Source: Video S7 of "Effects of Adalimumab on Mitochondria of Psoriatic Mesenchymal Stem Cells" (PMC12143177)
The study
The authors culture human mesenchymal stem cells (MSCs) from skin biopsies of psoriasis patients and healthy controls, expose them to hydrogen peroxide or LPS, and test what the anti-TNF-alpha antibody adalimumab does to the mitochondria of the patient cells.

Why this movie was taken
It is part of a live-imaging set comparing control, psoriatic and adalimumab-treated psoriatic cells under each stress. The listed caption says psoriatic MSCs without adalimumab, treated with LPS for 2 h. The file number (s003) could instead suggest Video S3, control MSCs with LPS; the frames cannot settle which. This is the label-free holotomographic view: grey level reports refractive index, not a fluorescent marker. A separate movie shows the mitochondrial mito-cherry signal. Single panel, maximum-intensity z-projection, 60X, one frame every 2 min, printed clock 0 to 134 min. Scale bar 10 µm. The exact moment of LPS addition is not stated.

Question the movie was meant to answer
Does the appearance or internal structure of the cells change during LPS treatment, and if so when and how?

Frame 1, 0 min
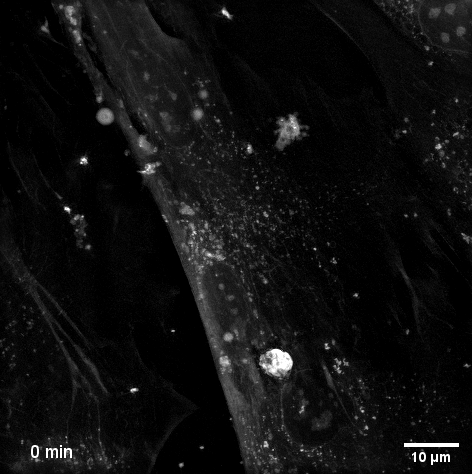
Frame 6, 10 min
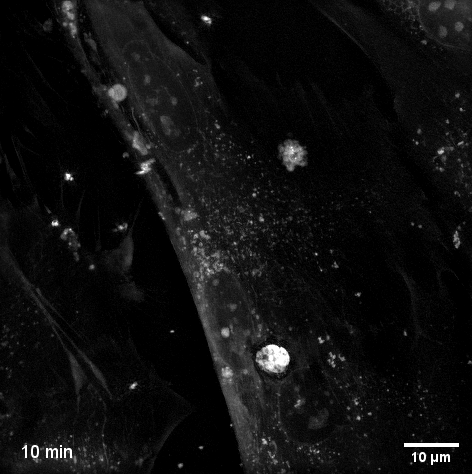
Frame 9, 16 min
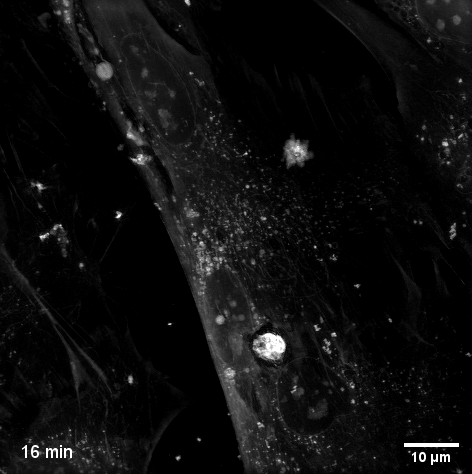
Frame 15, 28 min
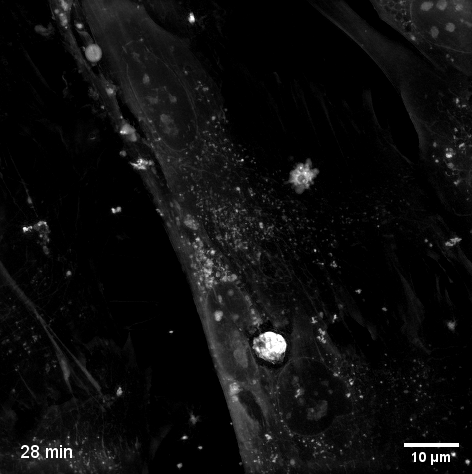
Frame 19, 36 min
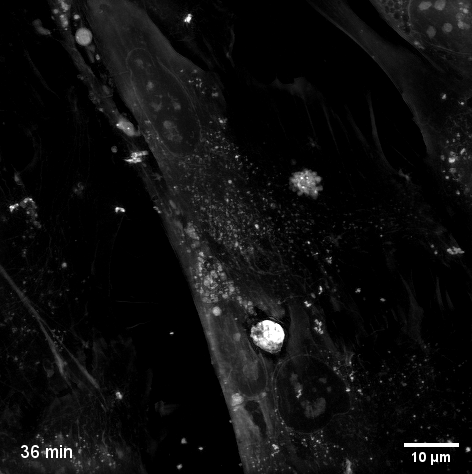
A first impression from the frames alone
Two surface bodies approach from opposite ends of the joined cells and gather in one zone. Frames: the dense body and the knobbly cluster start roughly 43 µm apart and are only about 10 µm apart by 106 min. Until about 36 min they move in opposite directions: the cluster travels roughly 10 µm toward the lower cells while the dense body moves up. Later both move up together, and after 120 min both reverse. A group of small bright granules that starts beside the dense body also ends next to the cluster. The notes treat the carriage as one-way. Established: retrograde actin flow carries surface-bound particles from cell margins inward. Inference: two opposed flows, perhaps from different cells, may meet in a sink near the granule-rich sheet, which could be a site where dead-cell fragments collect before uptake. One-way drift does not explain the early opposed motion. Distances are read from contact sheets.

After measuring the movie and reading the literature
Two debris bodies move with a reshaping, retracting cell
In one movie, two bright bodies close from about 42 to about 9 micrometres apart, and the mitochondria film of the same field shows both moving with the cytoplasm beneath them, apparently of one cell that is pulling in its tail, so a special collection site is not needed.

What cannot be tested comes first: depth, attachment, actin and the membrane outline are not available, and there is one pair of bodies in one movie.

The reader saw a dense sphere and a knobbly cluster approach each other and proposed two opposed surface flows, perhaps from different cells, meeting in a sink. The approach is real. Separation falls from 42.4 to 9.8 µm by 108 min. In the first 36 min the cluster goes 9.6 µm down and the sphere 5.0 µm up, while fixed specks move about 0.4 µm. Both later go up, then both reverse after 120 min. The granule claim does not hold well: the granules ending beside the cluster trace best to a group about 20 µm from the sphere at the start, though late tracks are weak.

The decisive evidence is Video S8, the mitochondrial channel of the same field. It matches this movie's fine texture best at the correct time in 12 of 12 tested frames, and Figure 2a confirms psoriatic MSCs with LPS. In it, early mitochondria on the right move down at about 7 to 10 µm/h while those at lower left move up at 5 to 14 µm/h; between 40 and 80 min nearly all go up. For both bodies, velocity follows that of nearby mitochondria, r 0.88 each, against shifted-series maxima of 0.47 and 0.57, with the same direction in all 6 epochs. The convergence is thus in the cytoplasm as well as on the bodies. The simplest reading is a single labelled cell pulling in its tail and turning toward the right.

Several measurements limit this. Right-hand mitochondria are poorly joined to the main network before 40 min (0 to 26% of pixels), though better later, so a second labelled cell is not excluded early. Both bodies outrun nearby mitochondria at times, for example 19.8 against 9.8 µm/h for the cluster at 0-20 min and 29.3 against 17.9 for the sphere at 48-80 min, so sliding, rolling or surface actin flow probably adds. The lower right nucleus also rises, so neighbours may pull. The cause, including any role of LPS, is untested.

Convergence is absent from the 3 other RI movies opened. In control MSCs with LPS, a process reaches a dense body, which then travels inward while the tip stays beyond it; this separates two bodies instead. No body is seen taken up.

The paper's figures and searched text do not discuss this. Inward transport of surface objects is long known. This is one measured, fairly ordinary case.

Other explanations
1. Two opposed surface flows from different cells meeting in a fixed sink: ~8%. For: early opposed motion is real; early joining of the labelled mitochondria is weak. Against: the opposed motion is in the cytoplasm too; the bodies' velocities co-vary (r 0.82); both later share direction and reverse together, so the zone is not fixed.
2. Retrograde surface (actin) flow as the main carrier: ~15%, and a likely added part. For: both bodies outrun local mitochondria in the epochs listed above; in s004 a process reaches a stationary dense body at ~62 min and the body then moves inward at 16-64 µm/h while the tip stays beyond it. Against: local mitochondria and the edge move in the same direction in all 6 epochs for both bodies. Actin not imaged.
3. Cluster floating or rolling freely: ~3% as the whole story. For: jitter, excess speed. Against: r 0.88 with local mitochondria.
4. Whole-group or neighbour pulling: could act with the main explanation; both bodies and lower right nucleus share later upward motion. Not separable here.
5. Drift or splicing: rejected; specks <1 µm.
6. Gathering for uptake: no uptake seen (0 of 2 bodies by 134 min); later uptake untested.

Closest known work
Nearest, opened: PMC5299216, beads on Swiss 3T3 lamellipodia carried rearward with actin at ~46 nm/s. Same: a surface object moves inward on a fibroblast-like cell. Differs: here at most ~8 nm/s, bodies of several µm, and mitochondria move too. Left as new: only one instance in which two bodies are brought together while opposed cytoplasmic motion is measured below them.
PMC2518865 (opened): HPV particles carried inward along protrusions and retraction fibres, blocked by blebbistatin; 55 nm virus. Resembles s004.
PMC12849310 (opened): beads on detached Dictyostelium show no net movement despite cortical flow; a caution against assuming flow carries bodies.
PMC11285874 (abstract only): internal flows in cell aggregates; multicellular.
Other searches gave nothing closer; the search covers titles and abstracts only.

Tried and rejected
Drift as cause of opposed motion: rejected. Low-pass correlation to match mito and RI frames did not find the matching time (uninformative); fine texture did, with wrong-movie controls. First mito-edge measure (95th percentile of y) was thrown by background and replaced, then tested over 8 settings. Fixed windows on lower nuclei may include the passing dense body; moving templates used instead. Granule tracks after ~60 min are unreliable. Connectivity test of the one-cell claim came out weak before 40 min, so the claim was narrowed. In s004 the second body's segmented area falls below 30 px late, so the last separations are approximate.

